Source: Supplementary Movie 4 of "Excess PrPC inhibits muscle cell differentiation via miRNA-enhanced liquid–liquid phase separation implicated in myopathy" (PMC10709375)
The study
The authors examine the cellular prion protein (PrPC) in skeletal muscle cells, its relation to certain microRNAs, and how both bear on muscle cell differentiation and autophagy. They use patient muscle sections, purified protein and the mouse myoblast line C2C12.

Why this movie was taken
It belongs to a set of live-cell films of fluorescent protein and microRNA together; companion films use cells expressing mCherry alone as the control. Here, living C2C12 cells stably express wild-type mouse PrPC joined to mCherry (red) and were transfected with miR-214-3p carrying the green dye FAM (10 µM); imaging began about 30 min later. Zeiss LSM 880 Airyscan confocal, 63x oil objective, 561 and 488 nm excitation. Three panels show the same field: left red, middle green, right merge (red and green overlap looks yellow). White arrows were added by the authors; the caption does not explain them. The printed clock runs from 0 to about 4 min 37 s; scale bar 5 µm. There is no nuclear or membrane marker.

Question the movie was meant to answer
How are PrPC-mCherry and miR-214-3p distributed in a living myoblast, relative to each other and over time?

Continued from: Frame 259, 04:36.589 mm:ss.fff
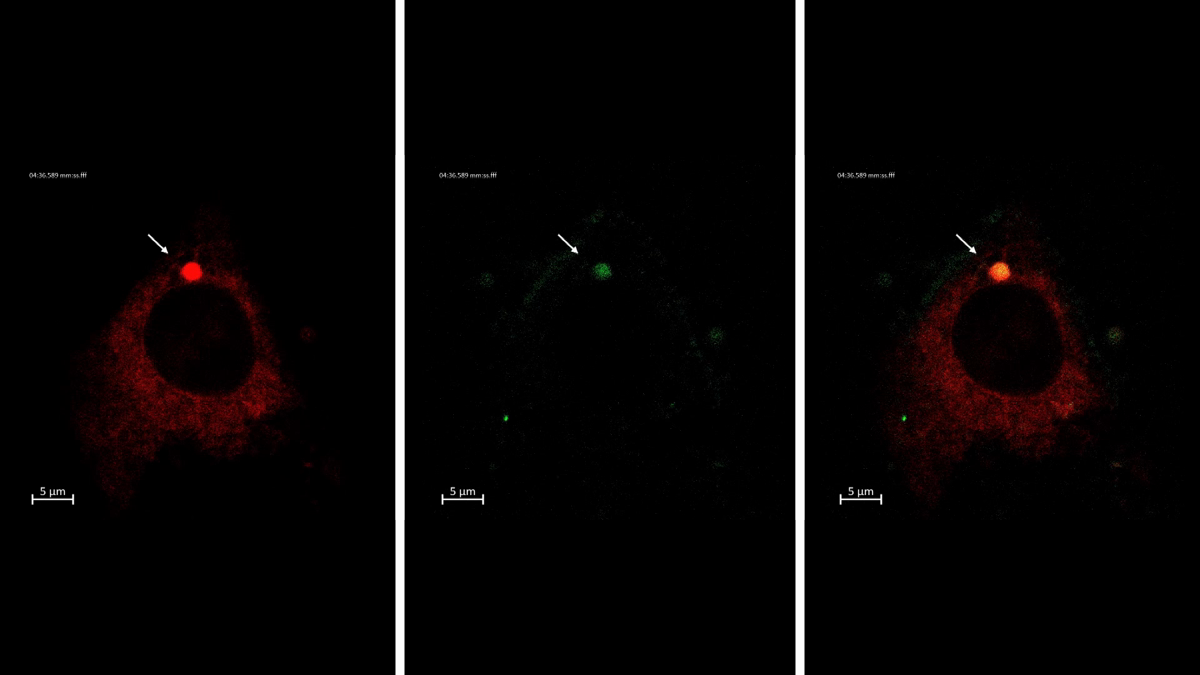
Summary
The myoblast keeps most PrPC-mCherry in grainy cytoplasm, with little in the nucleus, and concentrates it with FAM-miR-214-3p in one round body, about 2.5 µm wide, beside the nucleus. The body keeps both molecules from 0:00 to 4:36. It ends only about 0.6 µm from its start, including a small step toward the nucleus at 4:21–4:26, so it is probably confined by crowded cytoplasm or cytoskeleton. Its FAM falls by about a third, partly in steps and once together with that movement, while the microRNA band along the upper left margin halves and cytoplasmic PrPC-mCherry loses about a third. Nothing gains FAM in general, so bleaching plus small focus changes is the simplest explanation.

Small particles behave differently. Some dual-labelled ones appear briefly outside the cell (1:25, 2:45–2:50), probably drifting through focus; one at the right margin stays put. The microRNA also occupies a bright, nearly fixed spot without PrPC inside the lower left edge. A fainter microRNA-only spot moves about 4 µm to it from 2:45 and merges or overlaps with it by 4:37. A PrPC spot without clear microRNA moves outward from 1:20 and back inward at 2:24–2:40. The body could be a condensate, an endolysosomal or autophagic vacuole, or an aggregate.

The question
PrPC is widespread in the cytoplasm, whereas detectable miR-214-3p is sparse: both are enriched in the perinuclear body throughout (0:00, 1:09, 2:24, 3:33 and 4:36), and in a few peripheral particles. The overlap is selective, because each molecule also appears without the other, as in the two lower left microRNA spots and most of the cytoplasmic PrPC.

The movie answers the question partly. Distribution and persistence are clear for one cell over 4.6 minutes. Formation of the body precedes the film, and near-saturated PrPC signal hides modest changes. In the companion mCherry-only films, FAM also lines the cell edge and, in one cell, forms a round spot, but mCherry is not enriched there; a drifting particle bright in both channels appears there too, so such particles need not depend on PrPC. Direct binding, molecular exchange and whether the FAM dye still marks intact microRNA cannot be judged.

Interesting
1. Two microRNA-only spots meet near the lower left edge, and the bright one ends with about the FAM of both. This could be fusion of endosomes carrying transfection complex, or of microRNA-rich droplets. Confidence is high for the approach and low for true fusion, since overlap in depth looks the same. Faster imaging in three dimensions with endosome markers would test this.

2. The microRNA band along the upper left margin lies mostly outside the visible PrPC cytoplasm. It probably marks transfection complex on the surface or in a thin, PrPC-poor cell edge, and a similar edge signal in an mCherry-only cell shows that PrPC-mCherry is not required. Confidence is moderate for the location and low for the cause. A membrane marker, an acid wash and carrier-only or scrambled FAM-RNA controls would help.

3. The body stays single and round, and sheds no visible fragments. It could be a long-lived condensate or a storage or degradative vacuole; FAM fills its centre, so a coat on the membrane alone is less likely. The ring-like particle at the right margin is weaker evidence for a membrane, because a FAM particle on the other side of the cell shows the same ring, as defocus would give. Confidence is high for persistence and low for identity. Photobleaching recovery, LAMP1 and LC3 markers, electron microscopy of the same cell, and imaging before transfection would separate these and show whether PrPC bodies precede the microRNA.

